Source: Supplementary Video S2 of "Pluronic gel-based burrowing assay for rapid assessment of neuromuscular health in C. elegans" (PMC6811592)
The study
The authors set up an assay in which C. elegans worms burrow through a transparent gel, Pluronic F-127 (PF-127), towards food, and use it to assess nerve and muscle function in wild-type and mutant animals.

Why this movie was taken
It is part of the basic description of how worms move in the gel. It follows one worm of strain HBR4, which expresses the calcium sensor GCaMP3.35 in body wall muscles under the myo-3 promoter (green, brighter when calcium rises), in 26% w/w PF-127. There is a single fluorescence panel, showing the focal plane of the microscope. The methods give a 10x objective, 150 ms exposure and 3 frames per second. The printed clock runs from 00:00 to 00:29, read here as minutes and seconds. Labels in the first frame mark the head (arrow) and tail (arrowhead). Scale bar 50 µm.

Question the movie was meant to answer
What posture does the worm take in the gel, and how is muscle calcium signal distributed over its body as it moves?

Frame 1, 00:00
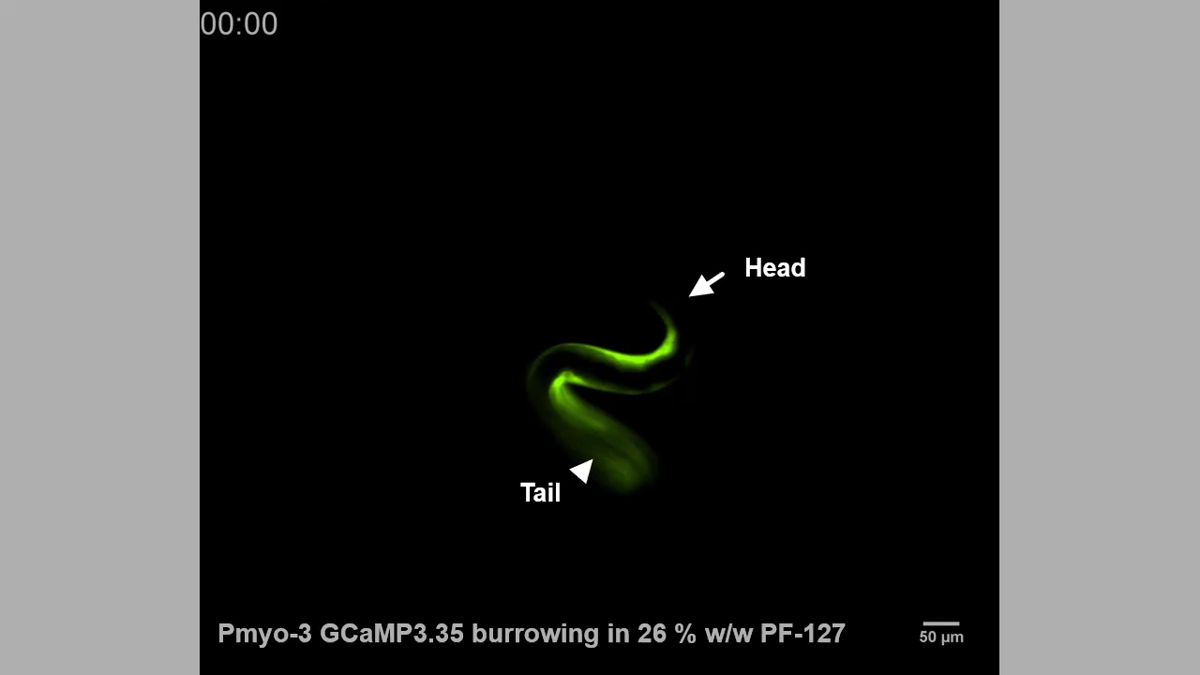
The worm's body wall muscle, 95 cells in four longitudinal strips, bends a pressurised body held within an elastic cuticle. Cholinergic motor neurons excite muscle on one side while GABAergic neurons relax the opposite side. Excitation lets calcium in, mainly through voltage-gated channels, and calcium switches on actomyosin contraction. From other work, bends passed from head to tail push the animal forward. PF-127 resists in three dimensions, so the assay loads this neuromuscular system more heavily than crawling does. GCaMP3.35, driven by myo-3, reports where muscle calcium is high.

Here the worm holds a tight S with two deep, opposite bends, and its calcium pattern fits alternating contraction. Muscle is brightest on the concave side just behind the head and again on the concave side of the mid-body bend, on the opposite flank, while the convex muscle at each bend is dim. Whether each flank is dorsal or ventral cannot be told. Shortened muscle also packs more sensor into each pixel, so some of this contrast may be geometric rather than calcium. The tail half looks broad and diffuse, and the visible body traces only about 0.5 mm, roughly half a typical adult's length. The worm is therefore probably also bent in depth, with its rear outside the focal plane, so dimness there does not show low calcium. A single frame cannot yet show whether the bends travel.

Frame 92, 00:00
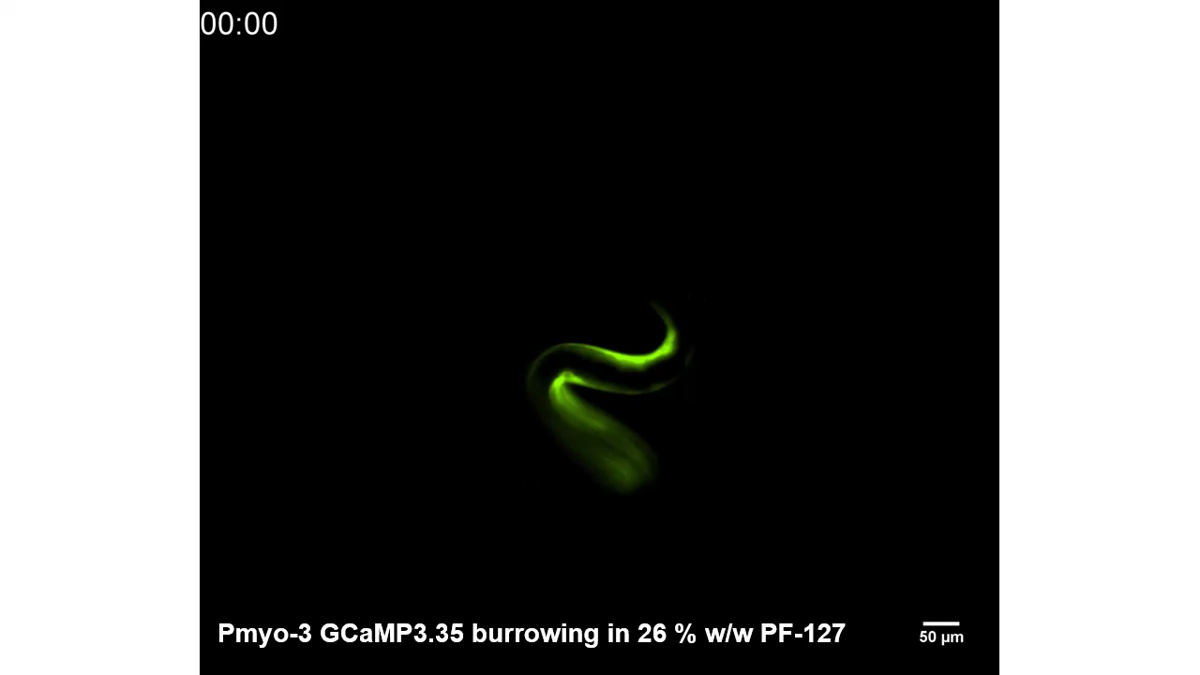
The worm's posture and muscle calcium pattern have not visibly changed. The same two opposite bends remain, with GCaMP3.35 still brightest in the concave muscle of each. The clock also still reads 00:00, so this is probably the opening image held on screen. It therefore cannot show that the muscles are sustaining a contraction, or that the gel has stalled the worm.

Between the two bends, the bright muscle strip on each flank fades gradually as it passes from the inside of one bend to the outside of the next, and both flanks carry some signal where the body straightens. That fits a graded handover between opposing muscles, probably set by the balance of cholinergic excitation and GABAergic inhibition along the body, although geometry and focus could also contribute. Whether this pattern travels tailward remains untested.

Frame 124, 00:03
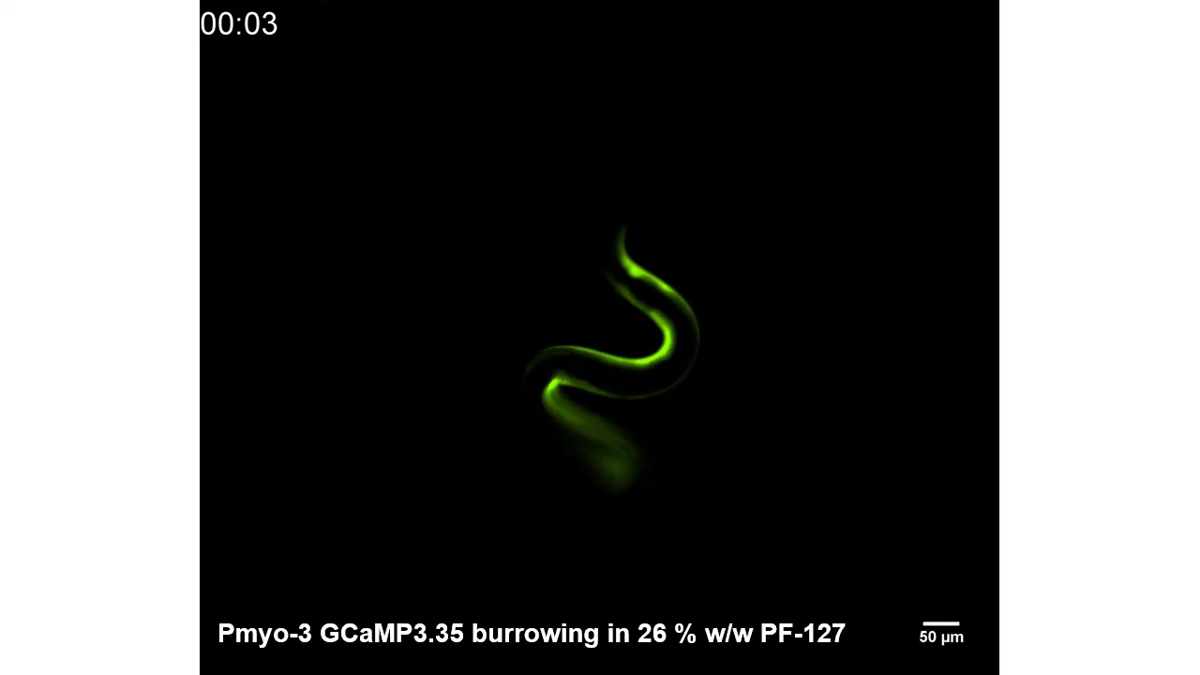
The worm is advancing, and its head has started a new bend opposite to the one behind it. Until about 00:01 the head keeps curling along the first bend while extending into the gel. At about 00:02, GCaMP3.35 brightens in the previously dim outer muscle near the head, and by 00:03 the head curves toward that side. The opposing head muscle now looks fainter, fitting a left-right or dorsal-ventral switch in excitation, probably by head motor neurons with inhibition of the opposing muscle, though focus may add to it.

The two older bends barely move in the gel as the head gains roughly 100 µm. If the body is sliding through them, fresh muscle must contract at each bend, so the activity wave travels tailward along the body. This supports the propagation earlier notes left open: the gel probably holds each bend as a foothold. The blurred rear narrows and dims, but out-of-plane movement prevents reading that as falling calcium or tracking the tail.

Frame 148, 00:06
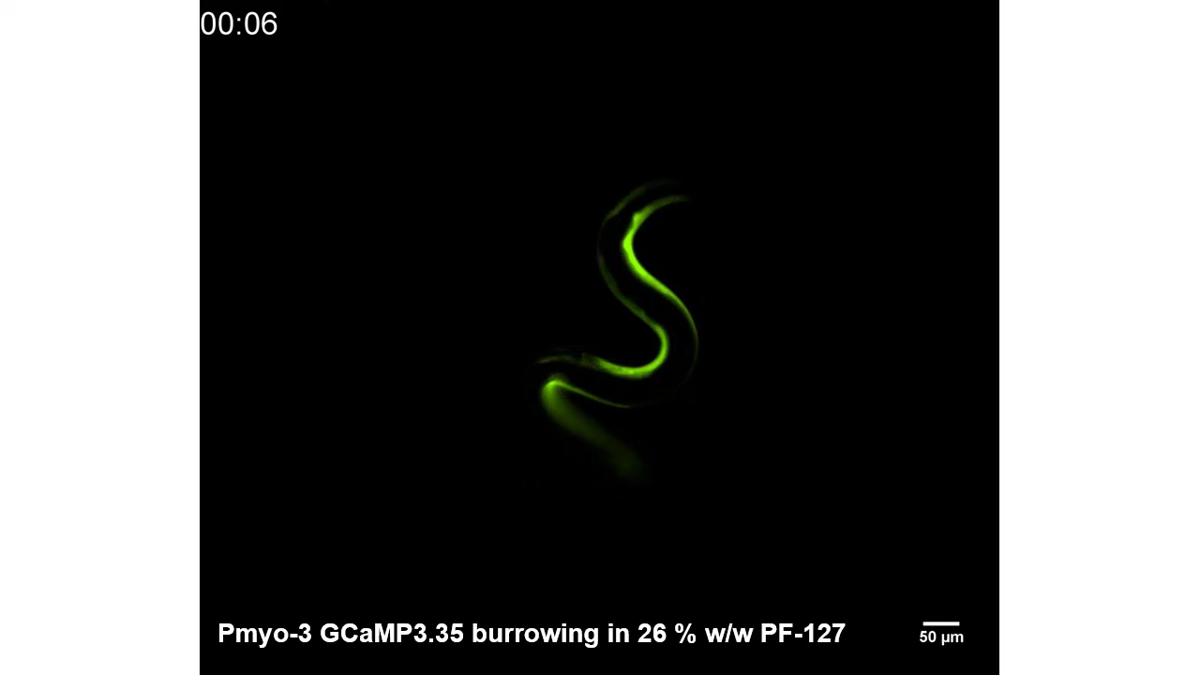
The worm has turned the head switch into a full third bend while threading its body through the older two. The head extends roughly another 100 µm and curls steadily round. GCaMP3.35 grows from a short bright patch near the head into a long band along the concave flank, with the opposite muscle faint. More muscle cells in series are probably being recruited as excitation spreads tailward.

A small bright knot in this muscle strip, probably the same tissue throughout, gives the propagation idea firmer support. It moves forward about 70 µm, while the strongest signal comes to lie behind it at the bend's apex. The middle and rear bends shift little, so the gel probably still supports them. The middle bend's inner muscle stays bright, but its strip fades towards the outside of the rear bend, as expected if muscle there is relaxing, though focus could contribute.

The outer head muscle becomes faintly visible from about 00:05, which could be refocusing rather than a new switch.

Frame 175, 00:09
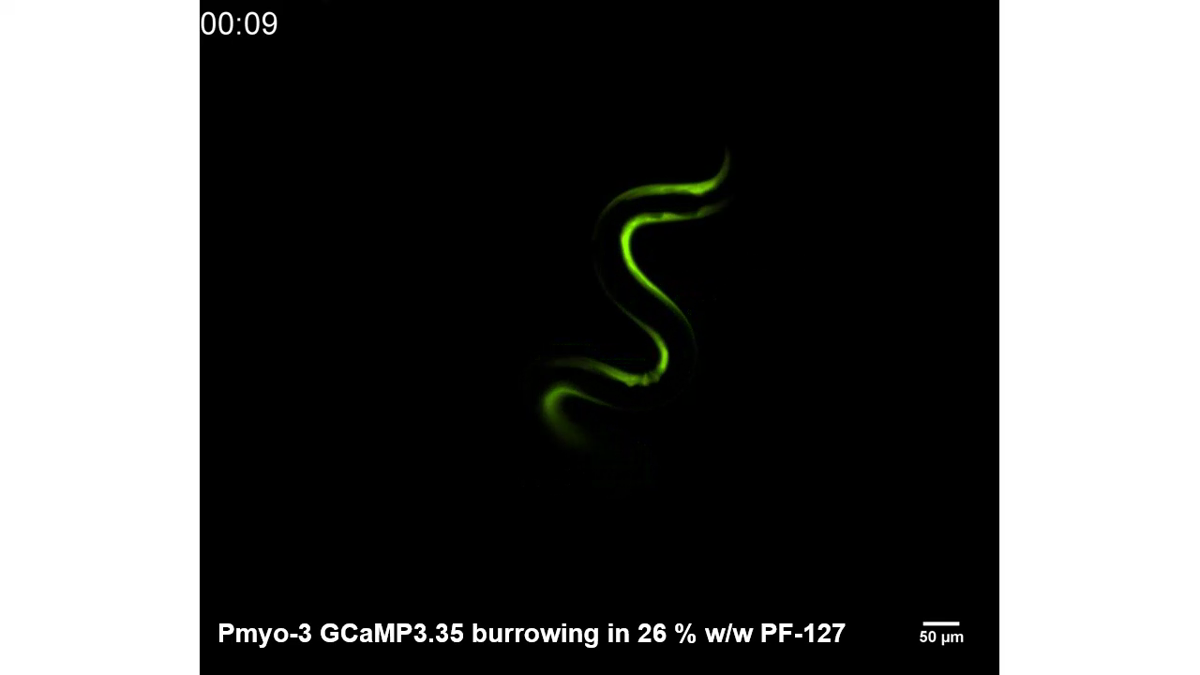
The worm has begun its next head swing, reversing excitation again to start a fourth bend. At 00:07 the outer head muscle is still faint. Its GCaMP3.35 signal brightens at about 00:08 as the head straightens, and by 00:09 the tip curls toward that side. Both flanks are visible in the neck, so refocusing may contribute, but the curl supports real contraction. The previous switch came near 00:02, making this half-cycle about 6 s. That is slow compared with crawling on agar in other work, probably because of the gel's resistance.

The middle bend now gives the clearest evidence of propagation. A notched stretch of its inner muscle, possibly near the vulva, slides roughly 90 µm headward into the apex, matching the head's advance, while the bend stays put. This stretch brightens on arrival, fitting excitation passing tailward from cell to cell along the strip, although compression or focus could add signal. The blurred rear also draws forward.

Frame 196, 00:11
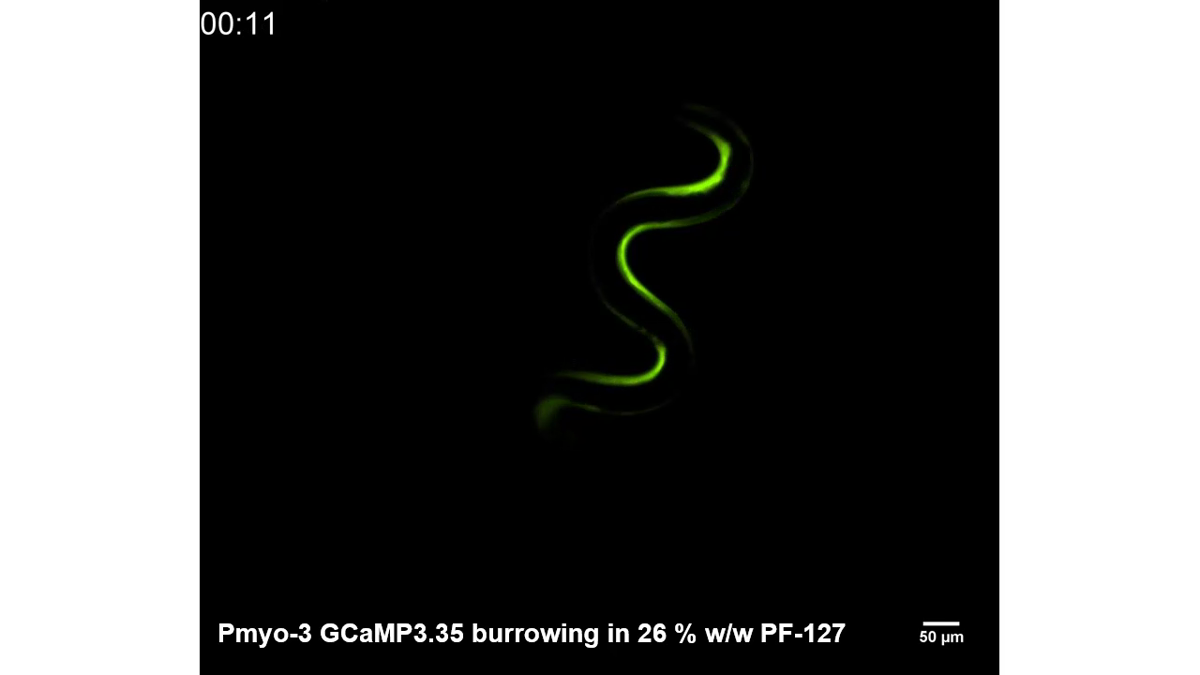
The worm has turned its head swing into a full fourth bend, and muscle is now switching off on one flank as it switches on along the other. The GCaMP3.35 band in the bend's inner muscle lengthens around the curve as the head advances roughly 80 µm. Opposite it, the neck muscle that was clearly lit at 00:09 thins and fades by 00:11. That muscle is still faintly outlined, so defocus alone is an unlikely cause. More probably calcium is falling there through less cholinergic drive and GABAergic inhibition, while stretching also dilutes the sensor.

The middle bend now shows the end of the contraction cycle. The notched stretch, bright on arrival, slides through the apex and dims as it leaves headward, while smoother muscle behind it takes over the bright inner curve. Calcium thus appears to rise and fall in the same tissue as the wave passes, though decompression may contribute. The blurred rear shortens, probably drawing forward, but focus leaves this uncertain.

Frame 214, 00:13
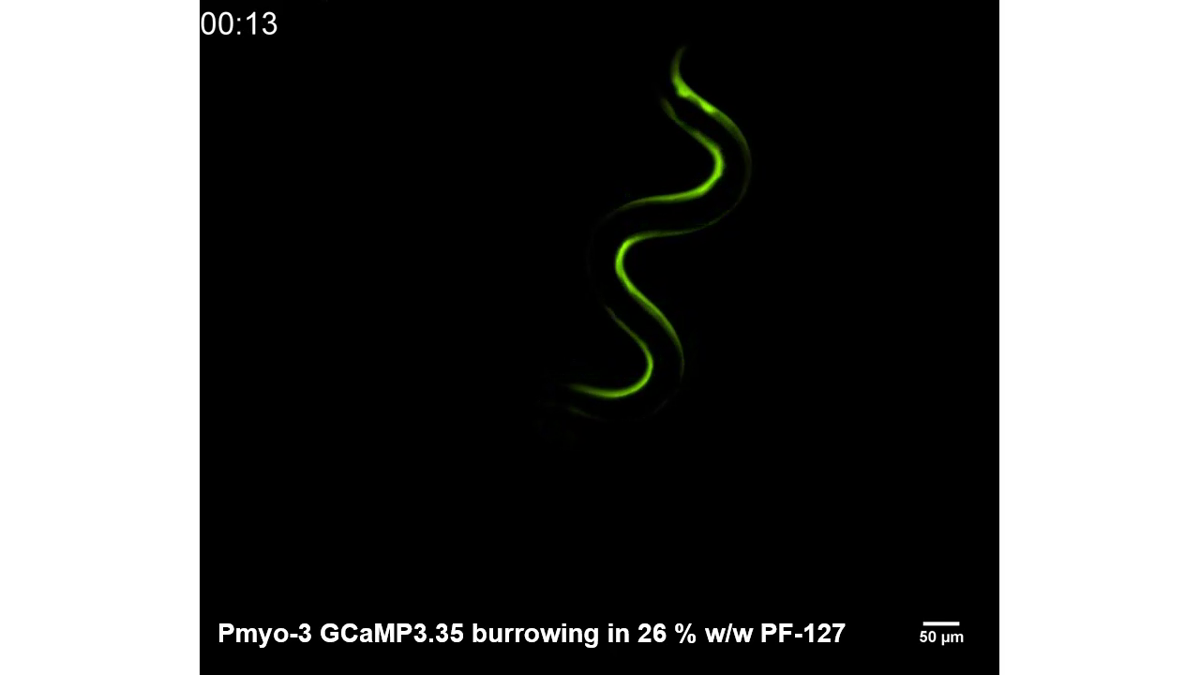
The worm has switched its head again and is starting a fifth bend, showing that the alternation between flanks repeats. At about 00:12, GCaMP3.35 brightens in the outer head muscle, which was faint at 00:11, as the head uncurls and extends roughly 80 µm. By 00:13 the tip curves toward that side. The opposite neck strip stays faintly lit but dims, so calcium is probably falling there as excitation moves across, though refocusing may help the outer muscle appear. This switch comes about 4 s after the last, against 6 s before, so a full cycle takes roughly 10 s and the rhythm is irregular.

In the fourth bend the brightest muscle becomes confined to the apex, fitting tailward passage of excitation. In the old middle bend, muscle leaving the apex headward thins and dims. These two bends and the third all shift tailward by about 10 µm, perhaps because the gel yields a little as the worm pushes. The blurred rear disappears and the muscle strips leading to it become thin and sharp. The rear of the body is probably being drawn up into the focal plane as it follows the front.

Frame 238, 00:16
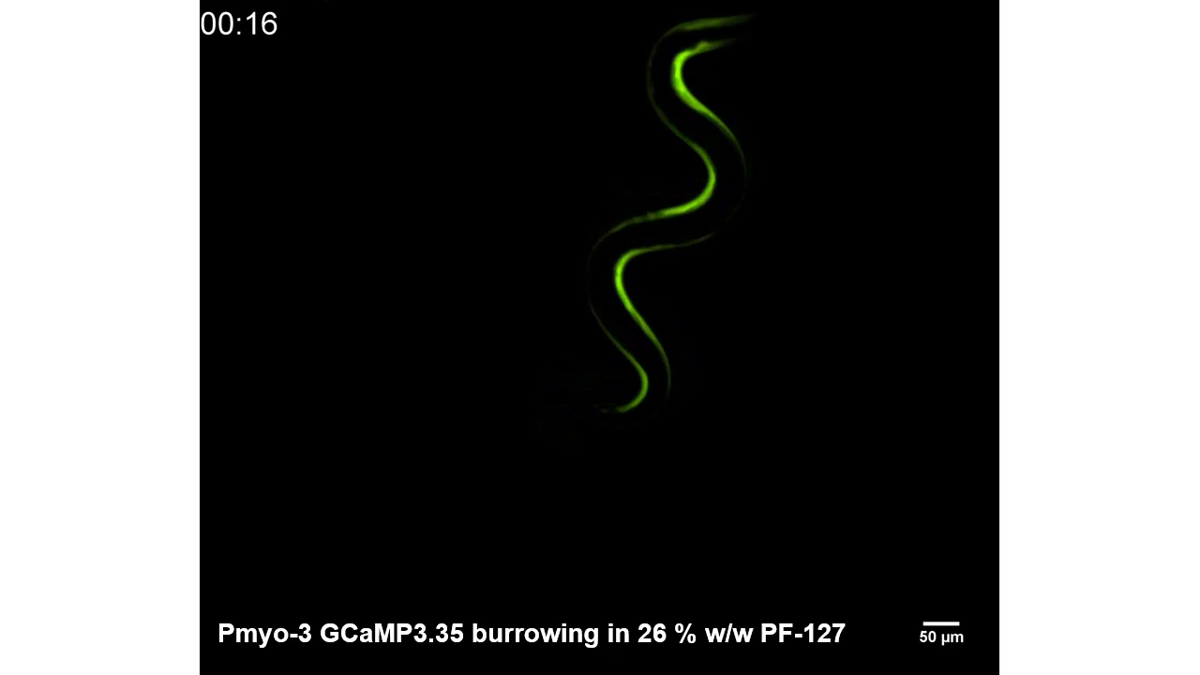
The worm has completed its fifth bend as its muscle wave continues tailward, but the gel is yielding a little under the push. The head gains roughly 100 µm and curls round. A pair of bright knots in the inner muscle slides headward into the apex, and the strong GCaMP3.35 signal spreads behind them along the concave flank. This again fits excitation recruiting muscle further back while the body advances through the bend.

The whole worm now appears to lie in the focal plane. Both rear muscle strips are sharp and converge to a tapered end where the blur used to be, and the visible body traces about 0.8 mm, against 0.5 mm at the start. The rear has probably levelled out as it was pulled along the front's path, so the opening posture was bent in depth. Bright concave and faint convex muscle now also alternate in the rear.

In the fourth bend, muscle passing headward out of the apex thins and dims, probably as calcium falls and the muscle re-lengthens. This bend and the two behind it drift tailward by about 20–30 µm while the head advances, so the footholds are good but not rigid.

By 00:16 the outer muscle near the head tip brightens, possibly preparing the next switch, but the tip has not reversed.

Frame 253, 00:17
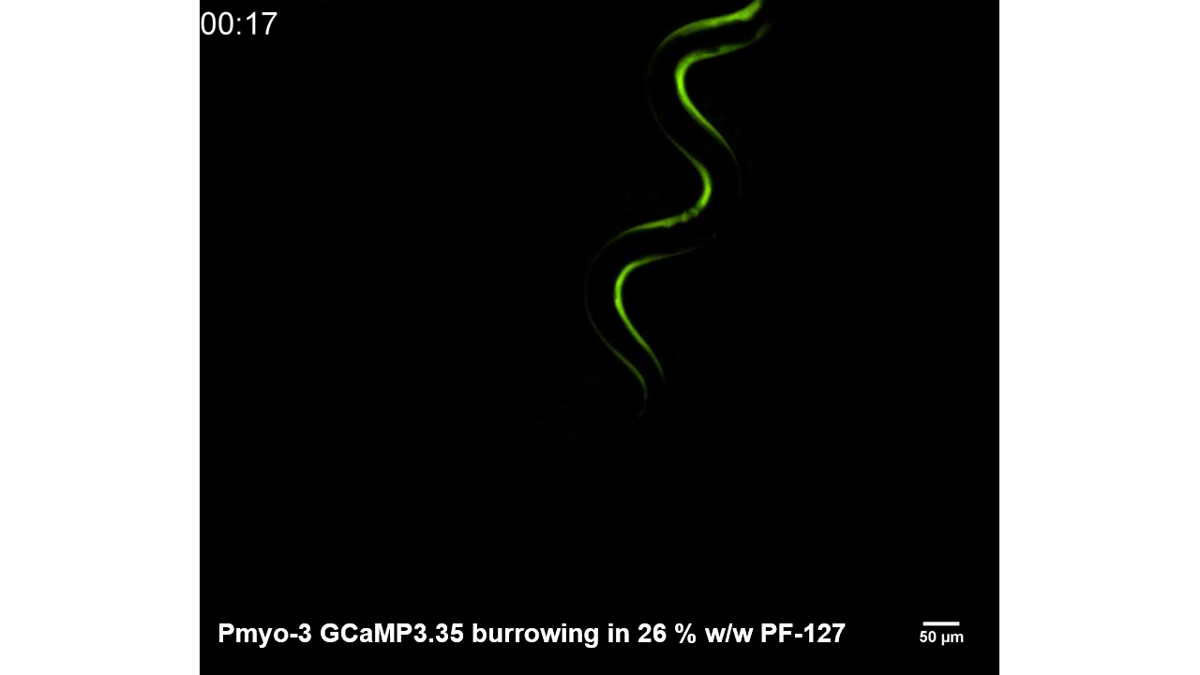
The worm has committed to its next switch, starting a sixth bend, so the outer-muscle brightening flagged at 00:16 was a real reversal. GCaMP3.35 intensifies along that muscle to the head tip, which turns toward it, while the opposite neck strip dims only partly. This fits head motor neurons shifting excitation across before the old side fully relaxes, about 4 s after the last switch. The tip reaches the edge of the view, so its curl can no longer be followed fully.

Further back, a notched muscle stretch brightens as it slides headward toward the inside of the fourth bend. It is probably the stretch seen in the middle bend near 00:09, on the same flank; if so, the same tissue has contracted, relaxed and been recruited again within about 8 s.

The third and fourth bends slip another 10–20 µm tailward, so part of the push is still lost to yielding gel. The tapering rear draws forward and fades, through travel, defocus or lower calcium.

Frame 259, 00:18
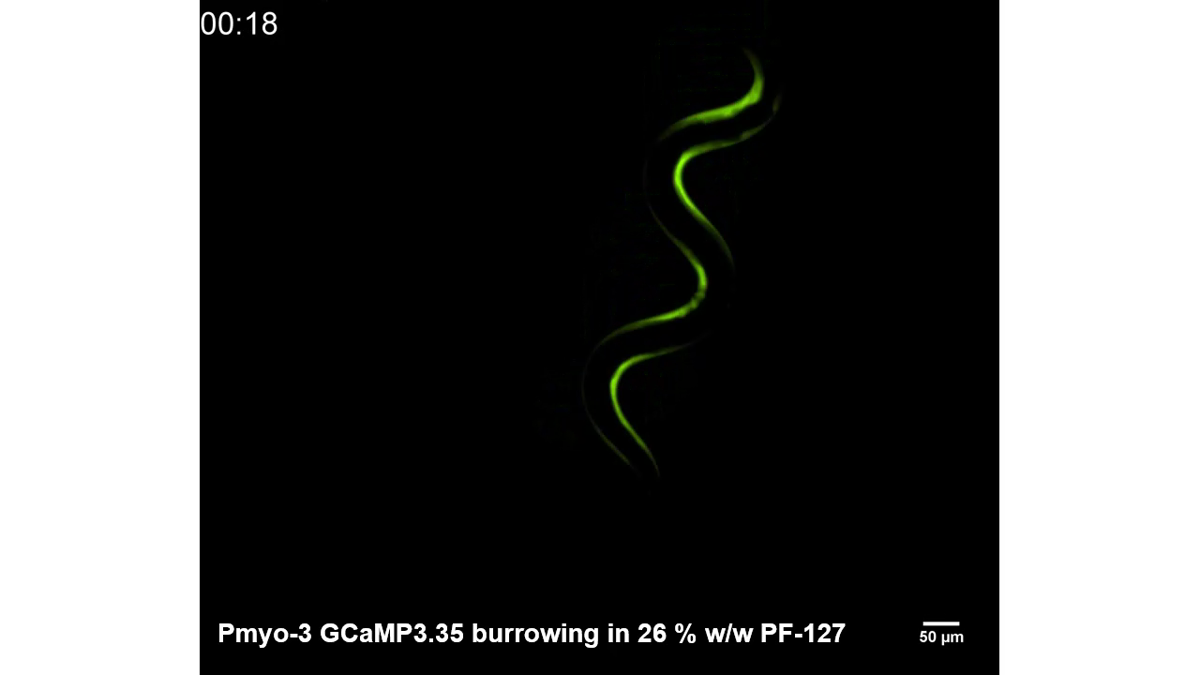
The worm is developing the sixth bend while its body keeps threading forward. The head is back in view and curls toward the side that was switched on at 00:17, confirming that reversal. GCaMP3.35 now follows that inner muscle as a bright band into the tip, while the opposite neck strip dims and is brightest only back at the fifth bend's apex. This fits excitation spreading along the new side as the old side relaxes behind the tip.

All the older bends shift together by about 130 µm with their spacing unchanged, so the stage was almost certainly moved to recentre the worm; this is neither retreat nor gel slip. Part of the slip reported at 00:17 could therefore be stage movement.

Relative to the fourth bend, the notched stretch still slides roughly 20 µm headward, staying bright on entering the apex. The visible rear also shortens, through forward travel or fading focus.

